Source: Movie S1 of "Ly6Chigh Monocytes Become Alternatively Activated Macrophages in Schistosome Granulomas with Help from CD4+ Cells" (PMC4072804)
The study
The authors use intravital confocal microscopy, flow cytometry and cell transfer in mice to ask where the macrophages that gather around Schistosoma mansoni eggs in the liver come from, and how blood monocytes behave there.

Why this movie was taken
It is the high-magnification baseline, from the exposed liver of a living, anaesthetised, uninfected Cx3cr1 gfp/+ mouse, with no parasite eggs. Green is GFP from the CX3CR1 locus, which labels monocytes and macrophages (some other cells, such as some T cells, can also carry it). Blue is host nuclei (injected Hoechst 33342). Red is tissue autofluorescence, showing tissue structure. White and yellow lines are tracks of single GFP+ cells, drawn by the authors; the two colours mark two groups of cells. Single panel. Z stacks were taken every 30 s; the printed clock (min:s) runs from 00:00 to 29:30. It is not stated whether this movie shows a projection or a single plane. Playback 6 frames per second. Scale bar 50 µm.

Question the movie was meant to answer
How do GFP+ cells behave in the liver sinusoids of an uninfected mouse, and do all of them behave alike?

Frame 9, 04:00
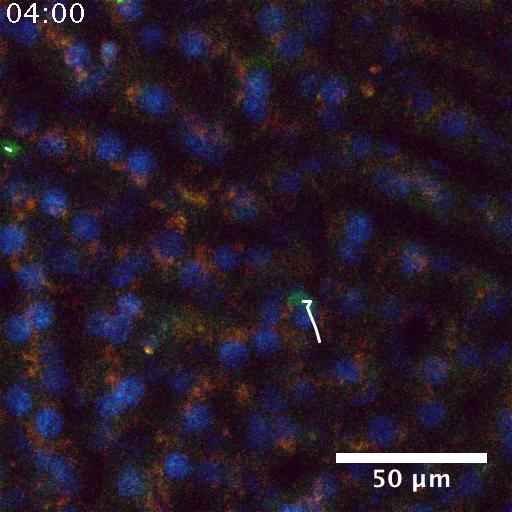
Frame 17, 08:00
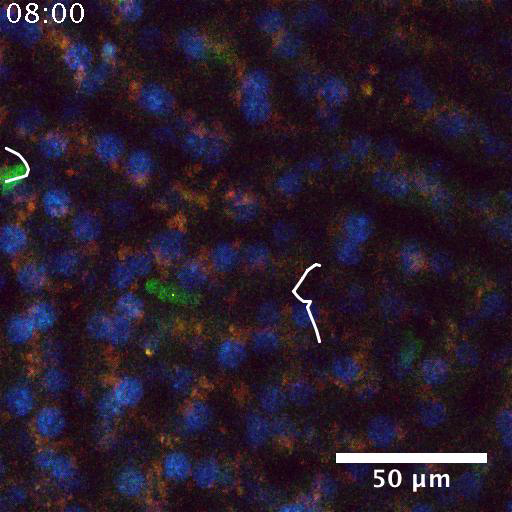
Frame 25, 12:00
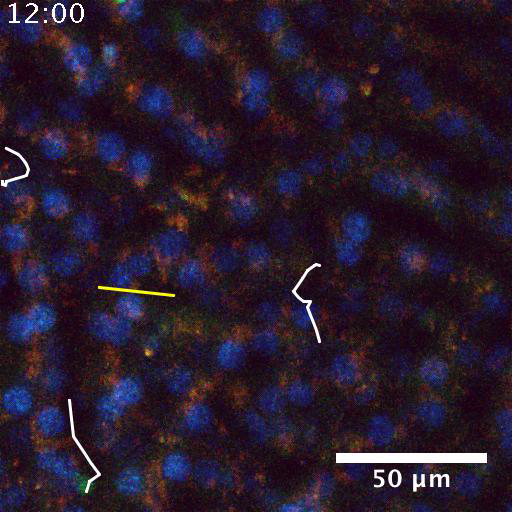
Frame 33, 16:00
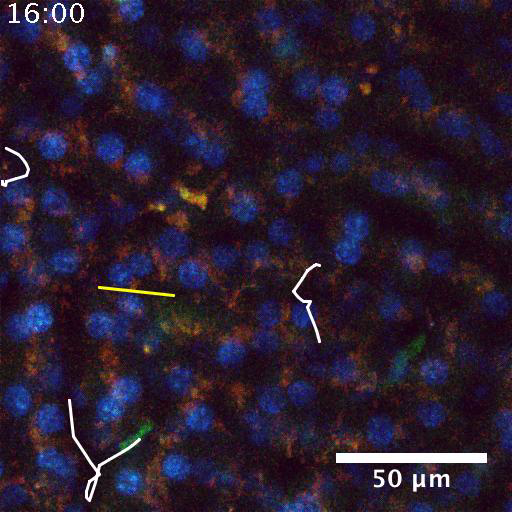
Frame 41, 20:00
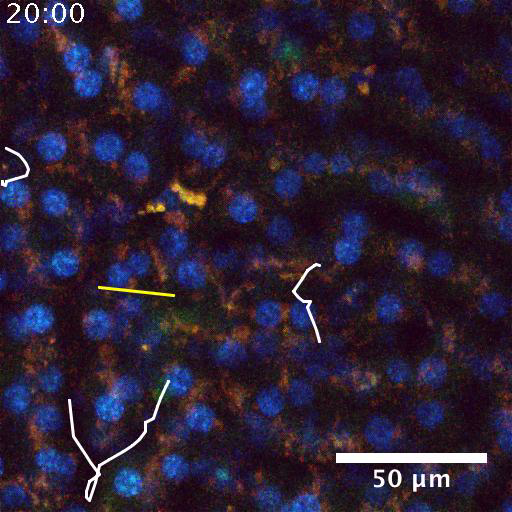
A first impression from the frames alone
Possible capture of one fast-carried GFP+ cell and its conversion into a patrolling crawler. Seen: an elongated GFP+ cell moves about 25 µm in 30 s (about 50 µm/min). At 09:00 a bright cell sits about 40 µm away down the connecting lane. The GFP body tracked from there slows from about 24 to 14 and then 6-10 µm/min, turns, reverses and crawls until the end. Inference: one cell may pass through carriage, braking and patrolling, so the authors' two track groups could be phases of one behaviour instead of two kinds of cell. The deceleration over 1-2 min would be a rarely seen record of a monocyte being captured in a resting sinusoid. The 30 s gap and the large brightness drop after 09:00 leave cell identity open.

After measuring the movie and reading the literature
Patrolling liver blood cells may hop between perches
In the liver of one living uninfected mouse, a few fluorescent white blood cells appear to switch between slow crawling and fast carriage along small vessels, so fast and crawling cells seen in such movies need not be two separate groups.

First, what could not be tested. No cell is photolabelled, frames are 30 s apart, there is no vessel dye, and all the evidence comes from one mouse. Two checks came out weak: brightness does not match across the sequence, and the path linking the second crawler to the fast cell is ordinary for points within lanes, 23%.

The reported sequence is there. A smeared GFP+ cell moves left along a dark lane at 08:00-08:30. At 09:00 a bright cell is in the connecting vertical lane, and from there a cell slows from about 21 to 14 to 6 µm/min and crawls. The lane carries no other comparable signal in the movie, the crawler's next sites were empty before, and the path is more direct than 99% of lane pairs. Against it, GFP falls fourfold between 09:00 and 09:30, and the only other fast episode, at f28, gave no crawler. Speed runs 46, 80, 21 µm/min, so no smooth braking is seen. I put one cell at about 0.72.

The first reader missed that the second crawler almost stops and then vanishes whole between 07:30 and 08:00, as the fast cell appears 50 µm away. Crawl, release, carriage, landing, crawl is the simple chain, but it is one post hoc coincidence: about 0.4.

Movie S2 shows the same field of the same mouse. I inspected 4 white tracks with large steps. All 4 mix fast steps with slow movement, 3 slow down after a jump, and 2 pause or crawl on both sides of one. In one, the old perch empties as the new perch fills within a frame. These tracks were picked for their jumps, so this gives no frequency. The scale bars of S1 and S2 disagree by about 24%, so S2 distances are uncertain.

The broader reading, that fast and crawling cells are one kind, is not supported. The paper's Ly6C labelling separates them in uninfected mice, and S1 carries no such label. The narrower point stands: a fast or slow track does not by itself identify a cell type, and mean speed per track, as in Fig 4D, hides switches. Detachment, adhesion and flow are inferred.

Exchange between blood and vessel wall is described in kidney, and crawls alternating with flights are reviewed. What is left is a liver case with re-landing in view: a new case of a known kind. One-second imaging with sparse photoconversion would decide it.

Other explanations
1. Two cells: the fast one leaves by a branch or in z and another arrives at 09:00. For: no label, 30 s gap, the f28 fast episode gave no crawler. Against: lane empty in the rest of the movie, arrival in the very next frame, direct path (1% of lane pairs). About 0.2.

2. Bright f19 cell flies on, a dimmer one appears at f20. For: fourfold GFP drop. Against: site empty before, same lane, 10 µm step. About 0.1; overlaps rival 1.

3. Crawler 2 left or moved out of the stack independently of the fast cell. For: one post hoc coincidence; lane test 23%. Against: full brightness one frame earlier, stable focus. About 0.55.

4. The authors mislinked cells in S2. For: manual tracking. Against: the old perch empties as the new one fills within one frame, and the lane at f1-14 holds one cell. About 0.1.

5. Drift, splice or overlay artefact in S1: excluded. Less than 0.02.

6. GFP+ lymphocyte instead of monocyte: cannot be tested here.

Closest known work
Nearest opened: PMC3898614 (Carlin 2013, passages). Crawling Ly6C-low monocytes in resting kidney are in 'constant exchange between the bloodstream and the endothelium', mean dwell 9 min, with Attachment and Detachment movies. Same: capture and release at rest. Left as new: mixed fast and slow movement of single tracked GFP+ cells in healthy liver sinusoids, with re-landing downstream in the same field.

PMC8485030 (review 2021, opened): slow crawling alternates with quick, round, low-adhesion 'flights'; cells seem to 'jump or slide'; detachment allows several rounds of scanning. Very close in kind; no healthy-liver monocyte case in the passages read.

PMC5742122 (review 2017, opened): patrollers in plaque-prone arteries detach and are carried away; LFA-1 blockade detaches them.

PMC10945343 (2024, opened): CX3CR1-GFP liver imaging; no fast-to-crawl switch in passages read.

PMC1073691 (NKT cells patrolling sinusoids): could not be opened.

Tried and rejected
Drift, focus jump, repeated frames, overlay artefact in S1: rejected. A dim cell already parked at f20-22 sites: rejected. Smooth deceleration: rejected. Brightness as identity: rejected. S2 as an independent mouse: rejected. Lane path as evidence for the crawler-2 link: withdrawn, 23% under a lane-restricted null. Double image at S2 f53: withdrawn, 5 pixels left after masking the overlay. Low-threshold detection too noisy. A check registration had a coding error and its fit is discarded; a check stopped at the edge of its scale range; both replaced by a check. Step reading in S6 unreliable because of thick tracks.

